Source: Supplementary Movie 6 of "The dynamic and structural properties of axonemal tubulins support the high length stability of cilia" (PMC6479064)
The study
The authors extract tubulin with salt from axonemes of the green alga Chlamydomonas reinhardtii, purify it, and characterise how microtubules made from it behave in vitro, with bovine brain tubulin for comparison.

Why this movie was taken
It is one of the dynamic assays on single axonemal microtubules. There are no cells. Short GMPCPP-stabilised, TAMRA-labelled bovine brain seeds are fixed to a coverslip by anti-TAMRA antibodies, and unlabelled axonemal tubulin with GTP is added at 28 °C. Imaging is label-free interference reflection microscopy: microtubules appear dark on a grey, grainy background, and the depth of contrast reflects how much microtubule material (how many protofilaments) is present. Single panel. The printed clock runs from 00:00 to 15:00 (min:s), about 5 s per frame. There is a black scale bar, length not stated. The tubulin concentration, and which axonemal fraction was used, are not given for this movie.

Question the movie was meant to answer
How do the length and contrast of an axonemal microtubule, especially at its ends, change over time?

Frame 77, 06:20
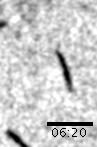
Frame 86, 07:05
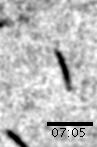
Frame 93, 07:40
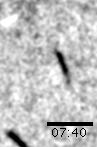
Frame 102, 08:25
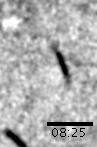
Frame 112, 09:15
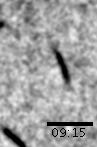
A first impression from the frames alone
A catastrophe that takes part of the wall and leaves a long-lived protofilament remnant. Seen: between 07:10 and 07:25 the full-contrast body draws back almost to the seed. A tail at about half contrast or less stays along the old track and keeps its reach for over a minute. Established: after cap loss, GDP protofilaments normally peel and depolymerise together within seconds. Inference: a subset of axonemal protofilaments stayed stable after losing lateral neighbours, so lateral contacts may not be strictly needed for their survival. This would suit a tubulin that builds a long-lived axoneme. A tilted tip is the main alternative, but the body also shortens, and the lost part does not return for about 75 s.

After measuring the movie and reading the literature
Microtubule loses part of its wall in catastrophe
In one event, an algal-tubulin microtubule abruptly lost most of its image contrast near one end but kept a faint strip that was refilled over two to three minutes; the source paper already reports and plots this event.

Tests this claim needs but cannot have here: a focus series, calibrated contrast and unclipped data. The reading below is therefore an inference from one event on one microtubule.

A microtubule is a tube of about 13 protofilaments. At catastrophe these normally fall apart together. Here the outer stretch of the lower end drops from 0.60 to 0.19 of seed contrast at 07:15 while the stretch behind it is still full; that stretch drops to 0.53 one frame later. The full-contrast body draws back almost to the seed. What remains has two plateaus, near 0.5 and 0.2. Its reach shortens slightly, then holds. The inner part refills to 0.91 by frames 113-120; the outer stays faint to about frame 120, some 2.7 min. Seed and neighbour are steady. The outer tier is weak: it passes the noise limit in 73% of single frames and rests on averaging.

Partial loss of the wall fits best, about 75%. The order of loss, a rate near the paper's shrinkage rate (bar length inferred), the plateaus and the inside-out refilling all speak for it. Several things speak against. The one catastrophe in axonemal Movie 4 left no remnant. Bright segments on another microtubule in this movie, and beyond this same tip later, suggest that ends here can lift off the glass, which also changes contrast. A bundle of two tubes is unlikely, since width is unchanged and integrated ratios are 1, 0.54 and 0.16, but clipping keeps it open.

Among other movies, none of five shows a straight remnant. Two of four axonemal ones show dim curved tails after shortening, where regrowth is not separated from remnant. None of four bovine catastrophes left a clear remnant. These counts are too small to compare tubulins.

The first reader's larger inference is not supported. A half-contrast strip may be several protofilaments still bonded side by side, its outer part was dim beforehand, and its nucleotide state is unknown. Why it survives is untested.

The finding is the source paper's own. Fig. 4g appears to plot this very event with an arrow at the remnant, the Results cite this movie for it, Fig. 5 draws it, and the Discussion proposes that such remnants template regrowth. Fig. 2 and Supplementary Fig. 5 add no remnant lifetimes. Outside it, CLASP-stabilised incomplete ends are the nearest relative. What is left as new is a description: tiers, lifetime and a tip already dim, n=1.

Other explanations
1. Tube or tip sloping off the glass, alone or combined with shortening (~15%). For: contrast steps down with distance; bright inverted segments elsewhere in this movie and later at this tip show that out-of-plane effects probably occur here; a reviewer raised it for curled tips. Against: outer part dims one frame before inner; plateaus; inner refills 0.53 to 0.91 while outer stays ~0.2; no bright inversion beyond the tip in frames 88-120 (about -0.04 to -0.07 after frame 88, versus -0.15 in frames 150-165; but -0.13 in frame 88 itself).
2. Two side-by-side microtubules, one lost (~8%). For: inner ratio 0.54; clipping hides absolute brightness. Against: integrated ratios 1, 0.54, 0.16 are not whole tubes; width is 6 px for seed and remnant; the upper extension thickens gradually (443 to 949 integrated units) rather than in one jump.
3. Complete shrinkage with thin fast regrowth within one 5 s interval (~2%). For: the 5 s interval; Movie 4 recovers fast. Against: the outer tier is present from frame 88 on with no gap.
4. Focus, gain or drift artefact (<1%): seed and neighbour steady.

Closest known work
PMC6479064 (source paper, opened): nearest; same movie, same event, same interpretation. Left as new: only the tier contrasts, the ~2.7 min lifetime and the dim tip before the event, n=1.
PMC6035287 (CLASP, opened in passages): incomplete ends stabilised by CLASP2; tip repair often over 60 s and up to 3-4 µm, sometimes curled. Same: long-lived partial ends refilled later. Differs: CLASP/EB3 present, and lagging growth rather than a remnant of shrinkage.
PMC4600729 (kinesin-5, opened in passages): micron-long curved ends that straighten into the tube; authors doubt that single protofilaments that long could be held by longitudinal contacts alone. Differs: motor-stabilised growing ends.
PMC9799970 (opened in passages): curl length at disassembling ends varies with species and magnesium. Differs: brief curls.

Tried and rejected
Rejected: focus, gain or drift; pure noise (averaged profiles); growth-only lagging tip (y74-80 was at full contrast before the event). Disfavoured, not excluded: tilt; two-tube bundle (width and integrated contrast).
Not usable: top bovine microtubule in Movie 2 (my line missed it twice); automated edge tracking in Movie 4 (replaced by segment contrasts); upper-left microtubule at frames 165-166, which drops from full contrast to a dim stub and bright segment, ambiguous between shrinkage and lifting, so not counted as a second remnant.

